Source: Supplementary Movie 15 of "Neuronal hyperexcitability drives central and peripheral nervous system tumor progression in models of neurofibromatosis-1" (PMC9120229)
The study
The authors compare the electrical activity of central and peripheral neurons from mice with different germline mutations in Nf1, the neurofibromatosis-1 gene, using multi-electrode arrays and calcium imaging, and test how drugs acting on channels or RAS affect it.

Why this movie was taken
It is the after-lamotrigine recording in a set of Nf1+/neo dorsal root ganglion (DRG) sensory neuron movies; companion movies show the culture before treatment and after tetrodotoxin. Nf1+/neo mice carry one Nf1 allele inactivated by a neomycin cassette. Lamotrigine (200 µM, about 3 min) is used as an HCN channel agonist. Primary neurons from postnatal day 4-10 mice were cultured for 10 days and loaded with the calcium dye Fluo-8 (grey, brighter when calcium rises). Single panel, wide-field, ×10 objective. Images were collected at 15 Hz over a 1 × 1 mm field; whether this 300-frame file keeps that rate and the full field is not stated. No clock or scale bar.

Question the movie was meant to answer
What calcium activity do Nf1+/neo DRG neurons show after lamotrigine, compared with before treatment?

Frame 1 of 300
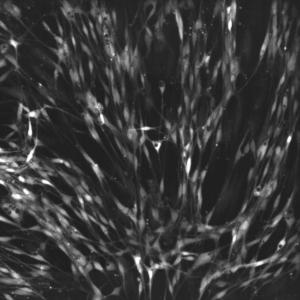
This culture mixes sensory neurons with what are probably their glia. Most cells here are slender spindles lined up in streams, the shape and arrangement of Schwann cells following axon bundles, although fibroblasts can look similar. Fluo-8 loads every cell type, so only a few rounder or process-bearing bodies are candidate neurons, and none can be identified with certainty.

In a DRG neuron, an action potential opens voltage-gated calcium channels. Calcium rises quickly in the soma and is cleared more slowly by pumps and buffers, so firing should appear as a brief brightening. Glial calcium signals, often released from internal stores, usually last seconds. Losing one Nf1 allele reduces neurofibromin, a brake on RAS, and other work links some Nf1 mutations to neuronal hyperexcitability through impaired HCN function. Lamotrigine should enhance HCN current, which can lower membrane resistance and dampen firing. It also blocks sodium channels, so any quieting would not point to HCN alone.

About three minutes into treatment, the cells retain dye and extended shapes, suggesting largely intact membranes. The brightest cells, clustered at one edge and scattered elsewhere, may have higher calcium, more dye or thicker bodies. One frame cannot separate these or reveal firing; that requires changes over time.

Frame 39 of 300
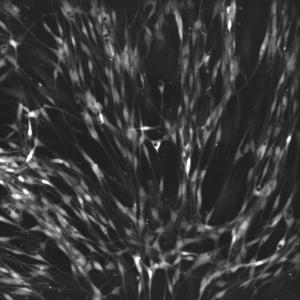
The culture is quiet over this stretch: no cell body, process or glial stream shows a calcium rise that stands out from small frame-to-frame variation. The brightest cells, in the crowded edge cluster and among the isolated process-bearing bodies, hold nearly the same signal throughout. That argues against their having been caught in mid-transient at the start. Their brightness more likely reflects dye load, cell thickness or a steady resting calcium level, which Fluo-8 intensity alone cannot separate.

If the file keeps 15 Hz, this covers about 2.5 s. A burst of firing would probably leave a somatic calcium signal lasting long enough to notice, but single spikes with small calcium entry could pass unseen, and slow glial signals can be many seconds apart. The silence fits lamotrigine dampening excitability, through HCN or sodium channels, but equally fits neurons that are sparse or simply between events. Only the pre-treatment movie can distinguish these.

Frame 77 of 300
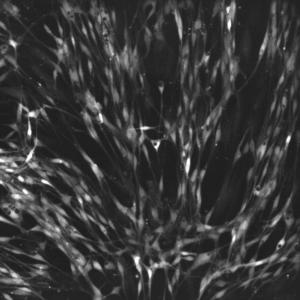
The culture stays quiet: neither the candidate neurons nor the spindle-shaped, probably glial cells show a calcium rise and decay. The bright cells in the crowded edge cluster and the process-bearing cells beside it keep their signals within several percent; the small changes there go with a slight shift of the field, not calcium entry.

If the file keeps 15 Hz, the silence now spans about 5 s, which strengthens the view that the bright cells hold a steady signal and are not mid-transient. No wave passes along the glial streams either. Sensory neuron cell bodies are not normally linked by synapses in the ganglion, but dissociated adult mouse DRG neurons can form working glutamatergic synapses in culture [PMC7928449]. The lack of any coordinated event could therefore mean low intrinsic excitability, weak coupling or few neurons in view. Lamotrigine could contribute, but this movie alone cannot show that.

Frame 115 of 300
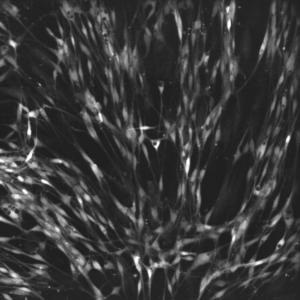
The candidate sensory neurons still show no fast rise and decay, so no burst is visible, but the culture is no longer perfectly steady. The rounded, evenly loaded body beside the central gap gains about 5% in Fluo-8 signal, and a tight group of cells at the end of a spindle stream gains a similar amount, as does part of the crowded edge cluster. A slow calcium rise could do this; so could a small focus or tilt change, because the cells are also shifting, and the gain is still small.

One cell of that tight group pulls in a thick process. The process shortens by about 16 µm over this stretch if the field is 1 mm, while its cell body stays nearly in place. Over about 2.5 s at 15 Hz that is very fast for actin-driven retraction, so it is probably recoil of a process that had been under tension, or the file spans more time than 15 Hz implies.

HCN channels carry an inward, depolarising current near rest, so enhancing them could in principle raise resting calcium slightly. A slow rise of this size does not test that. The dark, dye-excluding spots in some cells, probably vacuoles, were present earlier and do not visibly enlarge.

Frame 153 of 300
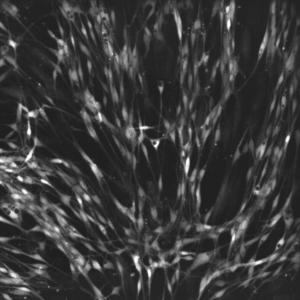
A very thin, flat cell spanning one of the open gaps, probably a fibroblast, produces the first clear calcium event. It starts to brighten as this stretch opens, and its signal climbs by roughly 60-70% above its own baseline, peaking just before the end. The rise starts at one end and moves along the cell: the half-rise passes over about 110 µm in some 15 frames, if the field is 1 mm. A signal that travels along one cell while the spindle cells beside it stay steady or drift only slowly is what an intracellular calcium wave looks like, probably released from internal stores, and a focus change would not travel like this. At 15 Hz the wave would move at about 100 µm/s, brisk for store release, so the true frame interval may be longer. Its slow rise, over about 2 s at 15 Hz, does not look like a burst of spikes.

No candidate neuron fires. The rounded soma beside the central gap continues its slow, smooth rise, now about 14% above the start, with no spike-like step and decay. The tight cell group at the end of the spindle stream also gets slowly brighter, and its process keeps shortening.

So lamotrigine has not silenced every calcium signal here. A single event in a probable non-neuronal cell says nothing about neuronal firing.

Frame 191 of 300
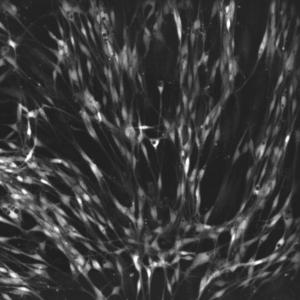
The flat, probable fibroblast clears its calcium: its signal is past its peak, falls to half within about 10-15 frames of the start of this stretch and is about 80% of the way back to baseline by the end. Rise and fall together last about 5 s at 15 Hz, a time course that fits store release followed by pumping back into the stores and out of the cell, better than a neuronal burst.

The most useful candidate neuron remains the rounded, evenly loaded body beside the central gap, roughly 30 µm across if the field is 1 mm. That size and shape fit a DRG soma better than a Schwann cell, though this is a guess without a neuronal marker. It shows no transient, but its signal has crept up to nearly 20% above the start, while the bright triangular cell close by stays within about 10% of its starting level. A small pear-shaped cell on a thin process in the gap, and the tight group at the end of the spindle stream, are creeping up too. Slow calcium loading in some cells would look like this. So would cells moving into better focus as the layer shifts, and one dye at one focal plane cannot separate the two.

Lamotrigine's part is still unresolved without the pre-treatment recording.

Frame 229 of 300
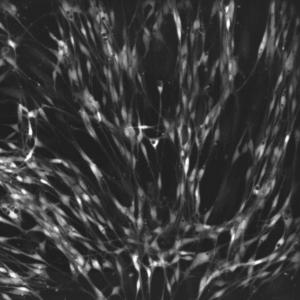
The culture shows no new calcium event. The flat, probable fibroblast in the open gap loses the last of its extra signal and returns to its starting level, the tail of its calcium wave. The rounded candidate neuron beside the central gap holds its slightly raised signal, the vacuole-bearing cell in the crowded edge cluster stays steady, and no glial stream lights up in sequence. The tight cell group at the end of the spindle stream goes on brightening slowly, while its shortened process now barely moves.

If the file keeps 15 Hz, the recording now covers about 15 s. For a cell firing detectable bursts at random, about once every 5 s, a silence this long would be expected only about 5% of the time, so any spontaneous bursting in the candidate soma is probably slower than that. The limit is looser for the glia and fibroblasts, whose store-release signals can be a minute or more apart. That one flat cell responded once while its neighbours did not therefore says little about whether lamotrigine affects them.

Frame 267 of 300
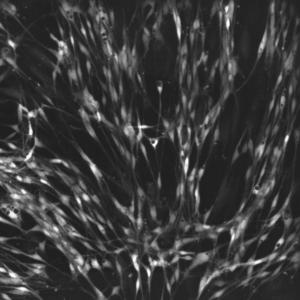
The candidate neurons again fire no visible transient, and no signal travels along the probable Schwann cell streams. The slow change continues: the rounded candidate soma gains about another 5%, and the pear-shaped cell on its thin process and the tight cell group at the end of the spindle stream also get brighter, while the triangular cell stays near its starting level. The rise is smooth, with no steps, so it does not look like summed bursts. It could be a gradual rise in resting calcium or a gradual improvement in focus. If the file keeps 15 Hz, the recording now covers about 17.5 s.

Calcium silence is not quite electrical silence. In other preparations, lamotrigine also inhibits some high-voltage-activated calcium channels, so at 200 µM it could shrink the calcium entry per spike as well as reduce spiking. It has an opposing action too: at 100 µM it blocked about a third of the current through TRESK and TREK-1 potassium channels expressed in cell lines [PMC8144350], and sensory neurons use such channels to stay near rest, so block could depolarise them a little. Nothing in this stretch evokes a response, so the movie does not show that the candidate neurons could still produce a transient if driven to fire.

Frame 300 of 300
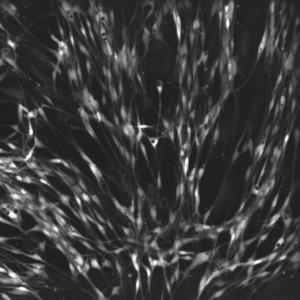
The candidate neurons end the recording without a transient, but not all at the level where they began. The rounded soma is now about 25-30% brighter than at the start and the pear-shaped cell about 50%, while the triangular cell ends where it started and other cells have dimmed. The probable Schwann cell streams carry no wave. Thin processes crossing the central gap stay continuous, without new beading, so there is no sign there of acute calcium-driven degeneration.

The cells have also drawn together: the rounded soma and the tight cell group at the end of the spindle stream are about 5% closer than at the start, some 16 µm if the field is 1 mm. Glia or fibroblasts contracting along the stream probably pull them, and the same movement may change focus and so contribute to the slow brightening.

If the file keeps 15 Hz, the whole recording covers about 20 s. Random detectable bursting in the candidate soma is then probably slower than about one burst every 7 s, though rarer events and small single-spike signals could be missed.

So after lamotrigine this field shows no neuron-like transient, and one calcium wave in a flat, probable fibroblast. That fits dampened excitability through HCN enhancement or sodium- or calcium-channel block, but also few or naturally silent neurons. Attributing it to the drug needs the same cells active beforehand, and ideally responding to a depolarising stimulus afterwards.

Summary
In a DRG neuron, spikes open voltage-gated calcium channels, so firing should briefly brighten Fluo-8 before pumps and buffers restore the baseline. Spindle cells, probably Schwann cells with some fibroblasts, dominate this culture, and no candidate neuron is confirmed. Across all 300 frames (about 20 s if the file keeps 15 Hz) no candidate neuron shows a rise and decay. The rounded soma beside the central gap would have revealed a change of about 5%.

One cell does signal. A thin, flat cell in an open gap, probably a fibroblast, brightens by about 60-70% from about frame 113, peaks near frame 147 and is back at baseline by about frame 210. The signal travels along the cell, as an intracellular calcium wave does.

Slower changes run alongside. About a quarter of the bright spots followed end more than 20% brighter, including the rounded soma, while fewer dim. A process shortens from the start, fastest between frames 77 and 115, and the cells around it draw together.

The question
After lamotrigine, this Nf1+/neo field shows no neuron-like transient, no synchronous activity and one slow event in a probable non-neuronal cell. The companion recording made before treatment shows more: over the same number of frames at least seven cell bodies there brighten and decay, some sharply, and the same search finds only the flat cell here. The difference fits less activity after lamotrigine.

It does not prove a drug effect. The two movies show different fields, one mesh-like and one of aligned streams, so cell number and type differ. Most cells active before treatment are small or spindle-shaped, so they may not all be neurons. Quiet fits HCN enhancement, sodium-channel block or reduced calcium entry per spike, but also sparse or silent neurons. In hippocampal slices, lamotrigine reduced firing without changing HCN current [PMC4964560], so HCN enhancement should not be assumed. No evoked response shows that the neurons could still signal.

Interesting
First, the flat cell's wave covers about 110 µm in some 15 frames, or about 100 µm/s at 15 Hz. I am confident of the event and its direction, less so of the cell type and speed. Store release is the likely source; a stretch-activated channel is possible, since spontaneous calcium transients in zebrafish DRG glia depend partly on Piezo1 [PMC10564127]. Check timestamps, then deplete stores or block Piezo1 and stain for a fibroblast marker.

Second, the process loses about 48 µm, nearly half its reach from the cell body, and ends blunt and thickened. Its cell group and the rounded soma come about 16 µm closer together, which rigid stage drift cannot explain. Contraction along the stream with elastic recoil is probable. At 15 Hz it is fast for actin-driven retraction, so the file may span longer. Track fixed beads and test blebbistatin, with and without drug.

Third, the slow brightening is patterned: the edge cluster's lower part and the centre gain, while the area near the shortening process's far side dims. The pear-shaped cell gains about 50%. A slow calcium rise is possible, but the image also sharpens as the layer moves, so confidence is low. Test with a ratiometric dye and focus lock, followed by a neuronal marker and high potassium.

